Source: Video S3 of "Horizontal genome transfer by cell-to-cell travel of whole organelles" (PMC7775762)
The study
The authors graft two tobacco (Nicotiana tabacum) lines and use live imaging, electron microscopy and genetic selection to ask how genetic material might pass between stock and scion. Nuc-kan:YFP plants make YFP from the nuclear genome (nucleus and cytosol); Pt-spec:dsRed plants make dsRed from the plastid genome (plastids only).

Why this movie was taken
It is one of the live recordings of plastids in callus cells at the junction between the two lines. Confocal microscopy, single merged panel. In the paper's figures YFP is shown blue, dsRed green and chlorophyll red, so dsRed plus chlorophyll overlap should look yellow; the same colours are likely here but not stated for the movie. The grey-white signal is probably cell wall stain (calcofluor white) or transmitted light; this is unsure. The white arrow marks a plastid of interest. Whether whole plants or callus pieces were grafted, and the light and sugar conditions, are not stated. The printed clock runs from 0 to 300 s; scale bar 10 µm.

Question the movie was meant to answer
How do plastids in cells at the graft junction behave over five minutes, and where are they relative to the cell borders?

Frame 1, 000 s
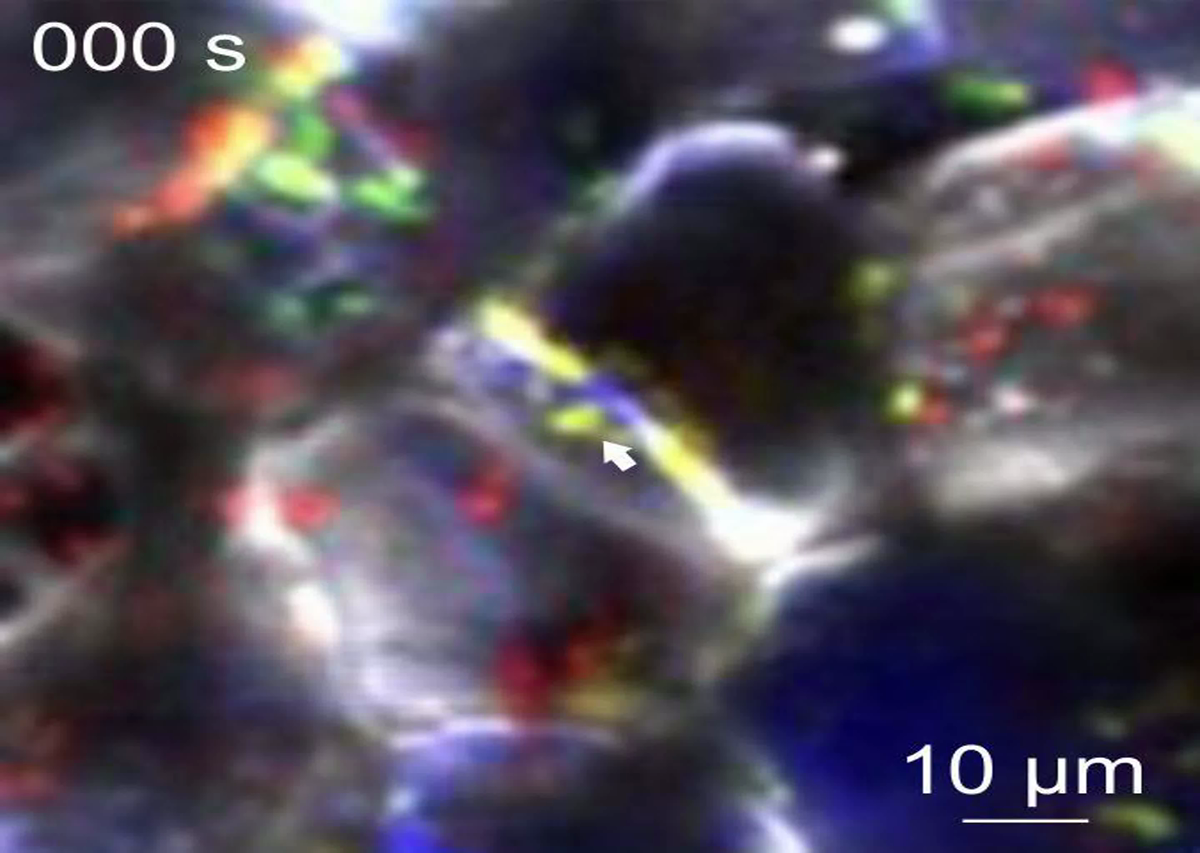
Callus cells from two tobacco lines are pressed together here, rebuilding contact across the graft. In wounded tissue such cells typically dedifferentiate, divide and lay down new walls. Each is lined by a thin layer of cytoplasm around a vacuole, and plastids normally travel within that layer on actin or sit anchored against the wall. Plasmodesmata, tens of nanometres wide, connect plant cells but should not admit an intact plastid. The experiment therefore asks whether plastids at this border stay within their own cell.

The labels report origin: dsRed is made inside plastids of one line, while YFP fills the cytosol and nucleus of the other. If the paper's channel scheme applies, both kinds of material already meet here. Plastids with dsRed and chlorophyll lie flattened along the border of a large, dark, probably vacuole-filled cell, with YFP signal between and beside them. The marked plastid, roughly 4–5 µm long, sits just off that border, in a narrow strip with patches of YFP. Plastids with chlorophyll alone occupy neighbouring cells, probably of the YFP line, while others show dsRed with little chlorophyll, suggesting mixed differentiation.

One optical plane cannot settle which side of the wall the marked plastid occupies, and its proximity to YFP does not show transfer.

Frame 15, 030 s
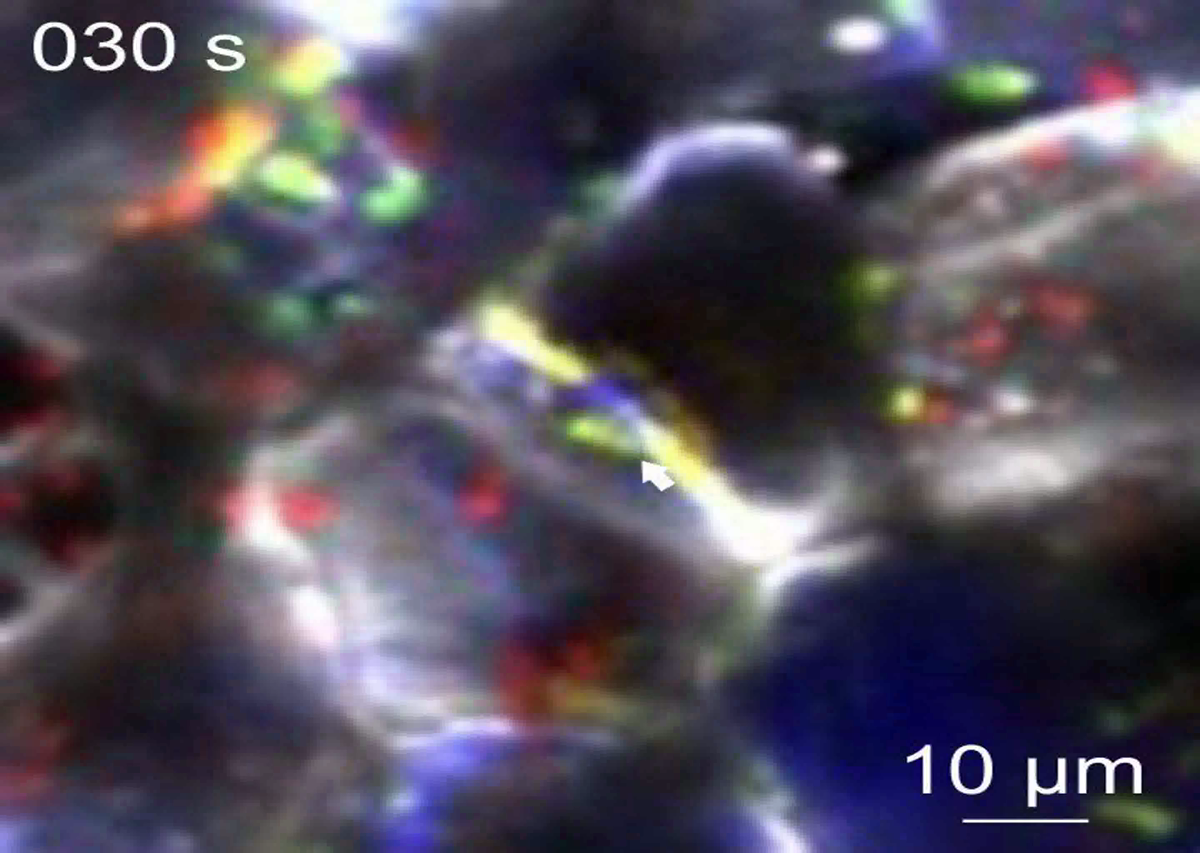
The marked plastid has begun to move within its narrow strip, along the cell border rather than across it. For most of the interval it only creeps and tilts. Then, in roughly the last 3 s, its front end swings into line with the border and advances by about 1–2 µm, leaving the body longer, about 5–6 µm. Such a stop-and-go shift probably reflects actin and myosin pulling a flexible organelle through thin cytoplasm, although rolling into the focal plane could account for part of the lengthening.

Drift of the tissue cannot explain this, because the flattened plastids lining the large cell and the neighbouring chlorophyll-only plastids hold their places, probably anchored or wedged between vacuole and wall. In the cluster farther along the junction, one dsRed plastid rounds up by mid-interval, by reshaping or turning.

The marked plastid is therefore mobile beside YFP-containing material, but no passage between cells is visible.

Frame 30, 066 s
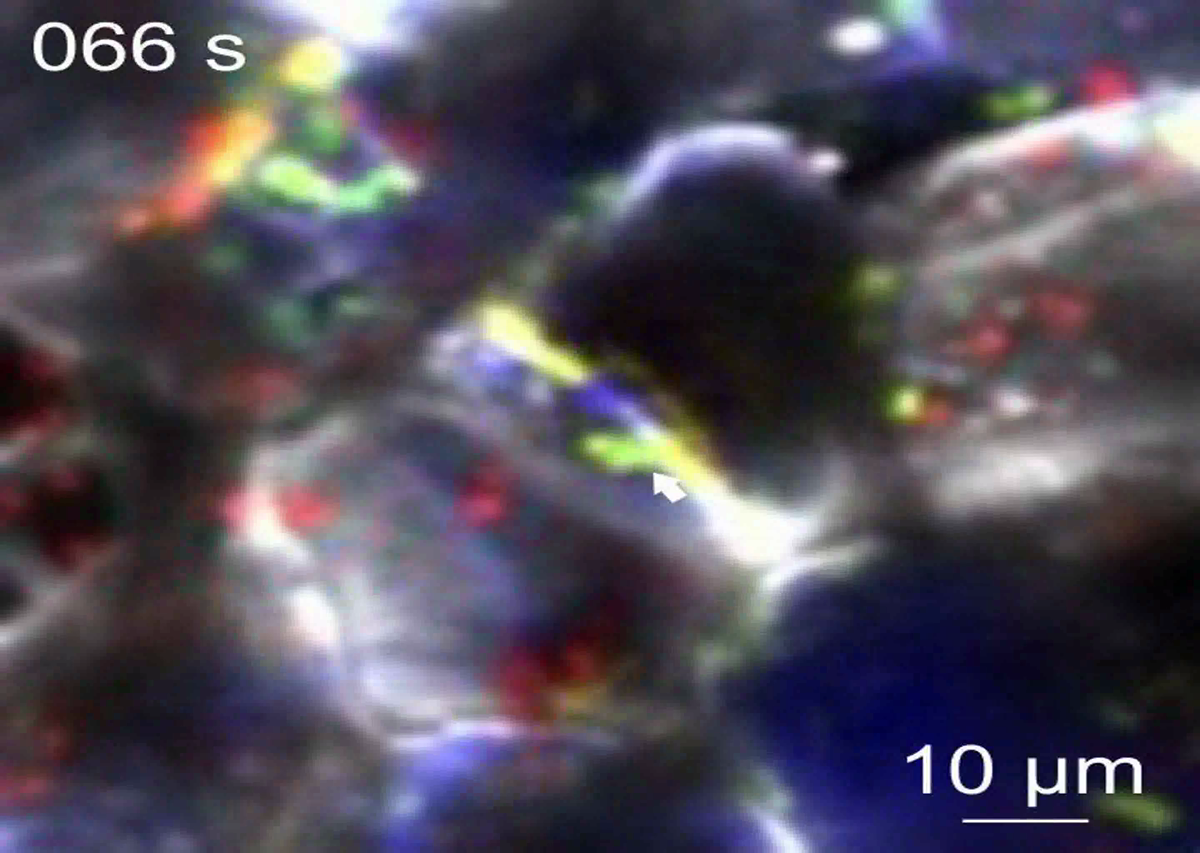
The marked plastid stretches and steps forward along the junction, behaving as a flexible organelle in confined cytoplasm. It lengthens from about 5 to 6.5 µm by 39 s and shifts about 2 µm along the border, nearly all of it in the first 12 s, then almost stops. Its smooth spindle becomes lobed, and its front end lies against the flattened plastids on the border. Uneven actomyosin pull, or pressure against that obstacle, could cause this shape, as could rotation. It still does not cross into another cell in this plane.

In the cluster farther along the junction, the rounded dsRed plastid stretches into a curved rod until, by about 54 s, its end meets a neighbouring dsRed plastid. The contact persists, but may be only apposition: in photoconversion work plastids with touching stromules did not exchange stromal protein, although earlier bleaching work in tobacco was read as exchange and the matter is disputed [PMC4719081].

Another dsRed plastid, beyond the large cell, slides 2–3 µm toward the bright wall of the next cell, mostly after 57 s, and begins to dim, probably leaving focus. Chlorophyll-only plastids nearby barely move, so motility differs locally among plastids.

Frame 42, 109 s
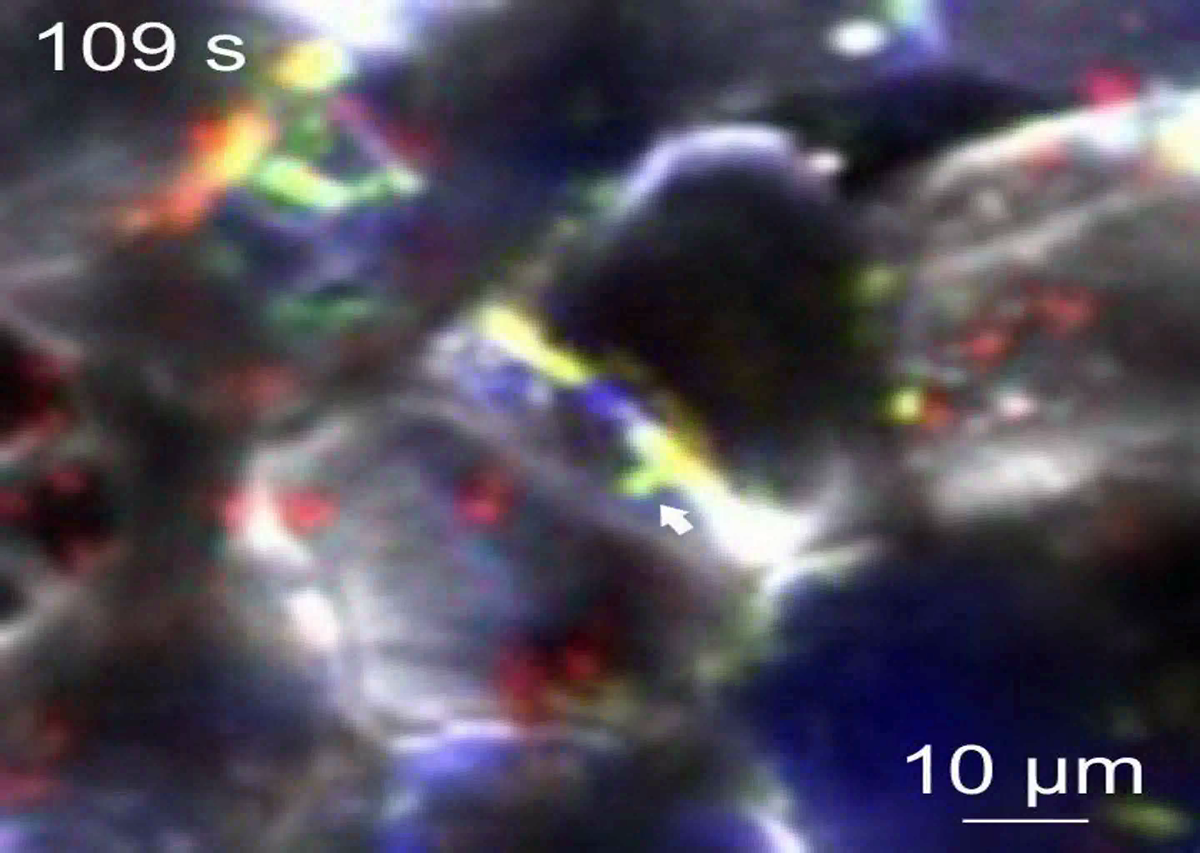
The marked plastid contracts against the border and then swings back off it. Its trailing end draws in by about 3–4 µm between 66 and 78 s while its front barely advances, so the lobed spindle becomes a compact wedge, about 4 µm long, pressed against the flattened border plastid; part of the shortening could be one body hiding behind the other. The wedge is still there at 91 s, after 13 s that the clock skips. From about 100 s a blunt lobe, and then most of the body, turns out into the narrow strip, away from the large cell.

The branched outline at 109 s is mostly overlap: the marked plastid is by then a short, compact body beside the end of the border plastid. Its bulk has shifted about 3–4 µm since 66 s. The border plastid probably blocks its path while actomyosin or cytoplasmic flow pulls the soft organelle sideways. No wall crossing is visible, and the overlap gives no evidence of fusion.

In the cluster farther along the junction, the two touching dsRed plastids stay together, though their link thins. Beyond the large cell, the drifting dsRed plastid reaches the edge of the bright wall and has almost faded by 94 s, probably passing out of focus. Most chlorophyll-only plastids remain in place.

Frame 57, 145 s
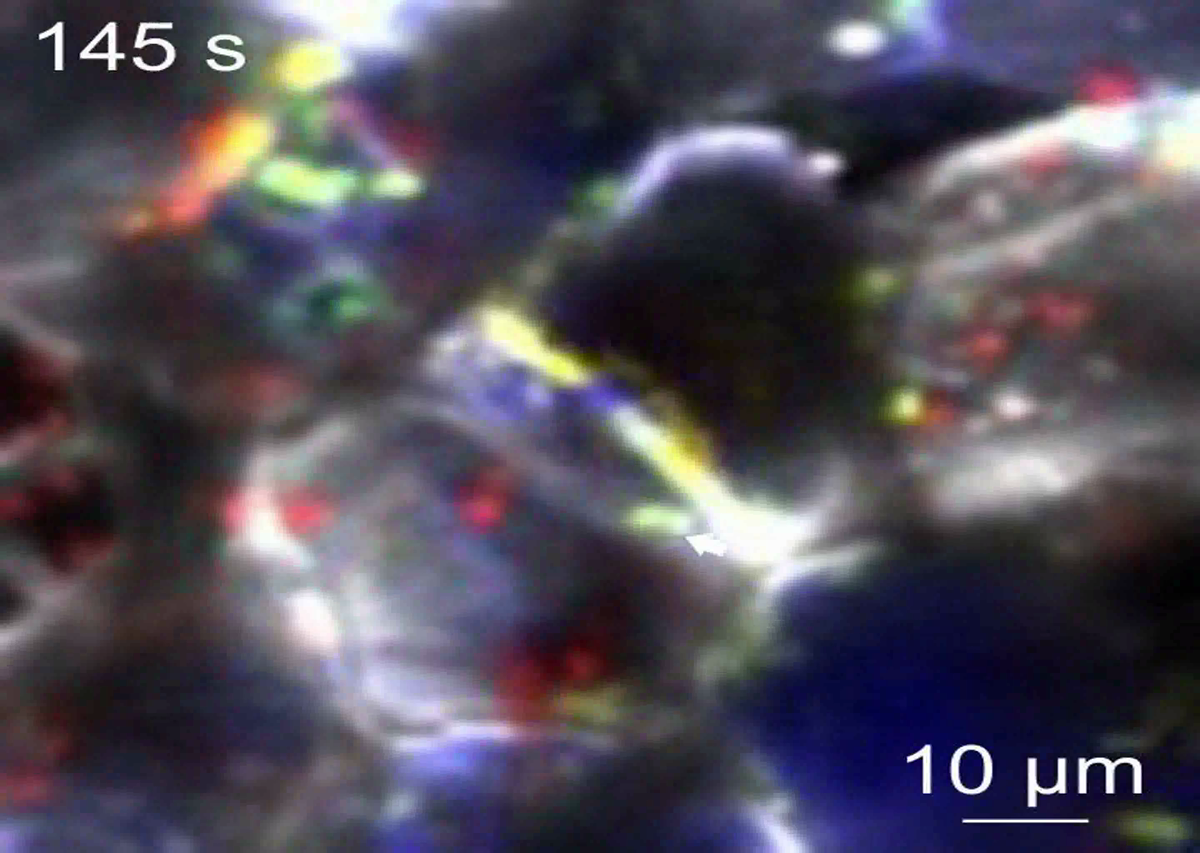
The marked plastid pulls free of the flattened plastid on the border and recovers a simple rod shape, so their contact was reversible apposition rather than fusion. Up to about 121 s it remains a blunt knob against its neighbour. By 127 s it has swung into a separate rod, about 5 µm long, lying obliquely across the strip, and it then moves little. The border plastid stays in place behind it. Actomyosin or local cytoplasmic flow probably drew it sideways, with its elastic envelope restoring the rod. It has moved 3–4 µm toward the strip's opposite wall, and its end now rests at that boundary without visibly crossing it.

In the cluster farther along the junction, the paired dsRed plastids shorten and their link narrows to a faint gap, suggesting that this contact, too, is loosening. Below them, a streak-like dsRed plastid brightens until about 124 s and becomes ring-like, perhaps turning to expose a dsRed-free inclusion such as starch.

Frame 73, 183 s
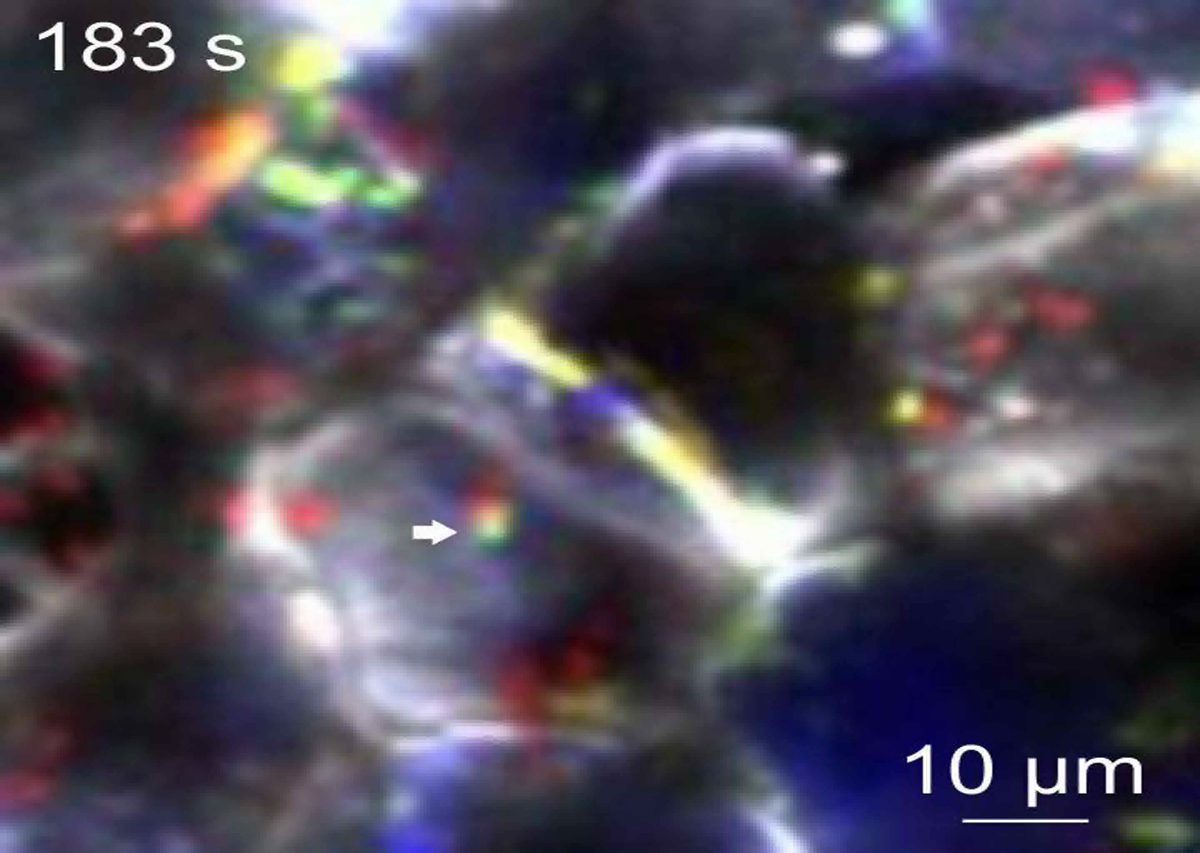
The marked plastid travels out of the junction strip and into the outline of the neighbouring cell, where it comes to lie against a chlorophyll-only plastid: the first apparent border crossing here. It covers about 13 µm, advancing about 4 µm between 150 and 162 s, then about 7 µm by 171 s before slowing. That burst, averaging 0.75 µm/s and briefly near 0.95 µm/s, fits actomyosin transport or streaming better than diffusion; in Nicotiana leaf cells several organelles average 0.6–1.5 µm/s [PMC4591342].

The plastid lies across the pale boundary, unbroken, from about 150 to 162 s. It is dimmest at 162–165 s, as its rear leaves the line, and brightens again beyond, so it probably dipped out of focus there. The boundary has kept its place since 0 s and runs into the bright cell corner, so it is more likely a wall than a cytoplasmic strand. An intact plastid would then need an opening far wider than plasmodesmata, and none is resolved; passage above or below the wall, within one cell, remains possible.

By 183 s it has shortened or turned end-on, and its dsRed overlaps its neighbour's chlorophyll; this shows close contact, not fusion. The flattened border plastids stay put, ruling out tissue drift.

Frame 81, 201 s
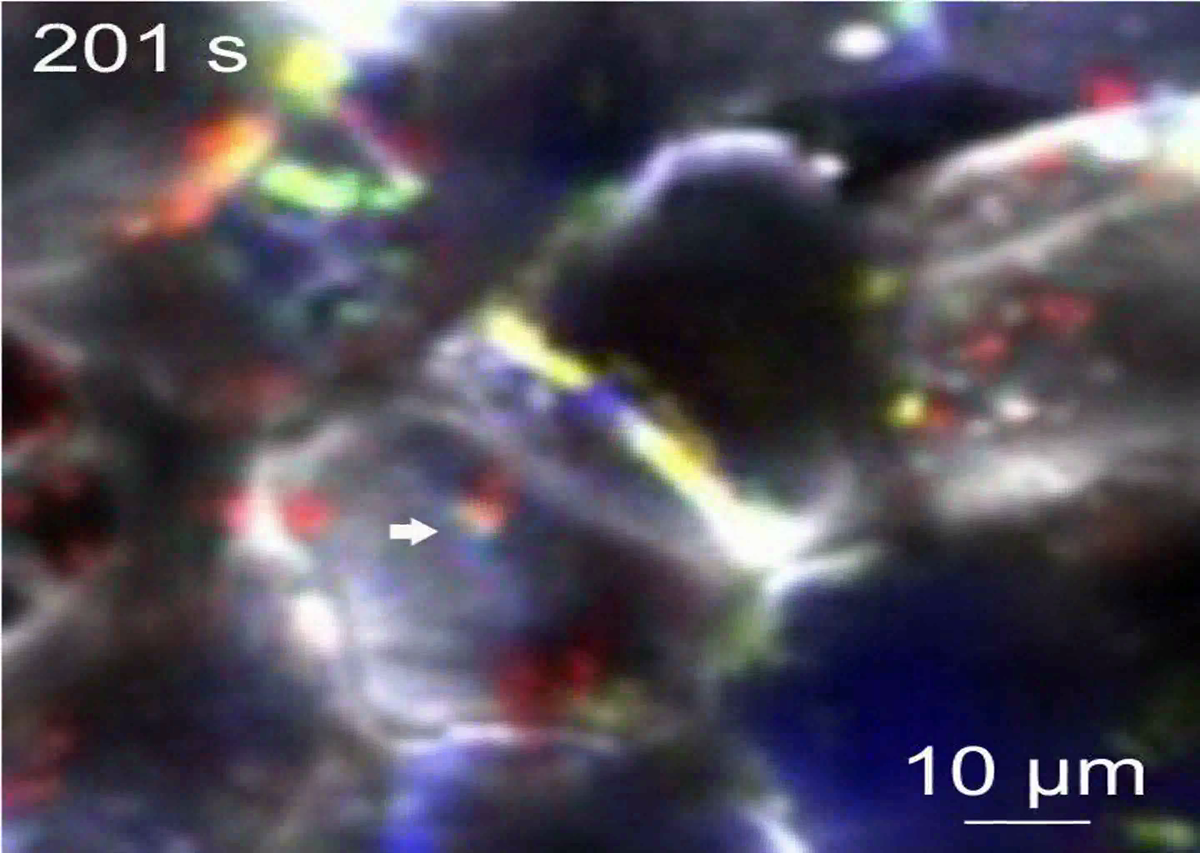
The marked plastid has stopped travelling and stays against the chlorophyll-only plastid inside the neighbouring cell's outline. It shifts only about 1 µm in 18 s, under a tenth of its burst speed, so it has probably come off its actomyosin track, left the streaming cytoplasm or become anchored in the cell's thin cytoplasmic layer.

Its dsRed signal shrinks and fades, slightly until 192 s and then steeply, to less than half by 201 s, leaving mainly the part that overlaps chlorophyll. Sinking out of focus or turning beneath its neighbour is the likeliest cause. In the cluster farther along the junction, a dsRed rod above the paired plastids fades over the same seconds, from about 189 s, so more than one plastid is probably leaving the plane. General bleaching is unlikely, because the border and paired plastids stay bright, and dsRed does not visibly spread through the chlorophyll-only plastid, so the fading gives no sign of fusion or content exchange.

The two remain in contact as their alignment tilts slightly. The marked plastid does not return toward the junction, but this pause cannot show whether it truly crossed a wall.

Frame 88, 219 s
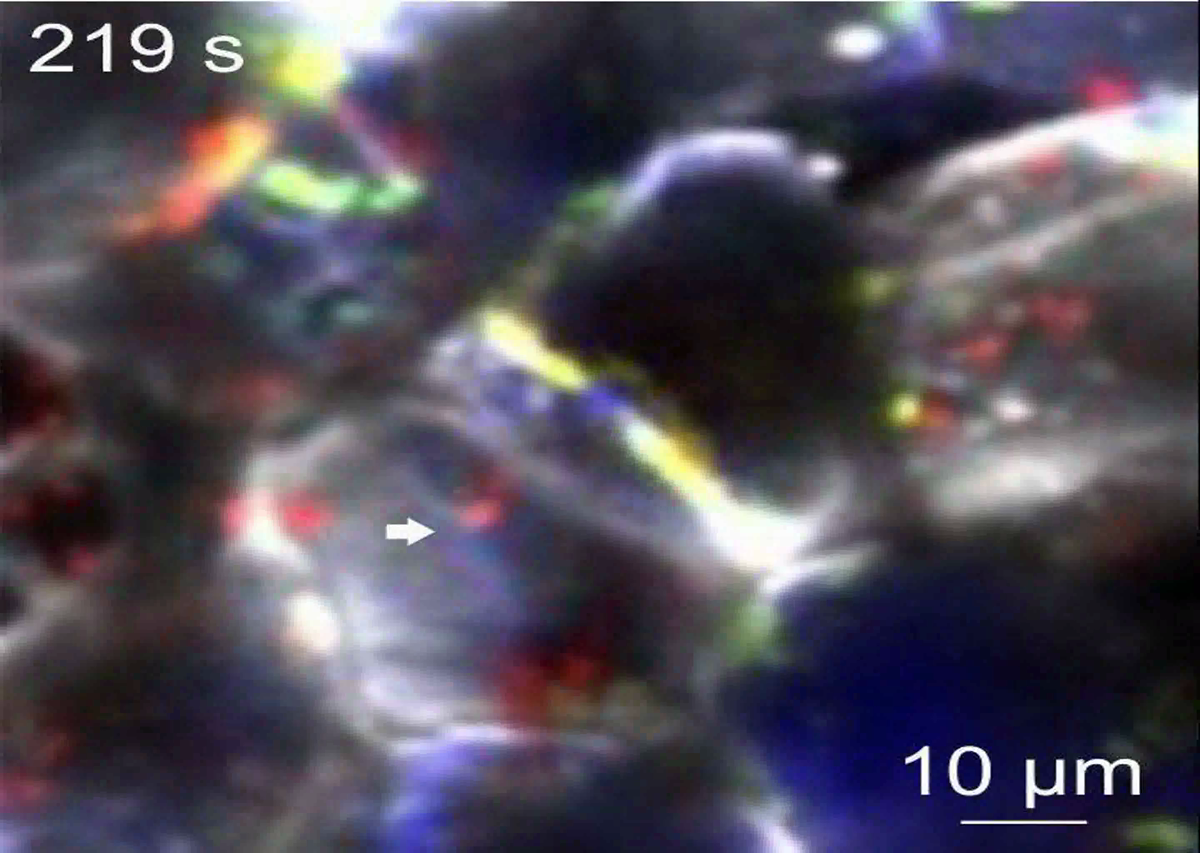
The marked plastid loses its last detectable dsRed signal, probably by slipping above or below the focal plane while its chlorophyll-only neighbour stays put. As it fades, the dsRed creeps about 1–1.5 µm around the neighbour's flank, at roughly 0.1 µm/s, too slow for another transport burst. It is still clear at 207–210 s, shrinks to a trace by 213 s and is essentially gone by 216 s. Chlorophyll persists where the two signals overlapped, so the overlap probably came from two stacked plastids and what remains is mostly the neighbour.

Breakdown of dsRed within seconds is unlikely, since the protein is generally very stable. Rupture or transfer into the neighbour should leave a diffuse cloud or a dsRed-labelled neighbour, and neither is seen, although strong dilution could hide them. The border plastids and the paired cluster plastids keep their dsRed and positions, arguing against general bleaching or a whole-field focus shift; the fading rod above the pair is gone by about 207 s, probably also out of focus. The marked plastid's fate, and which cell holds it, cannot be read from this plane.

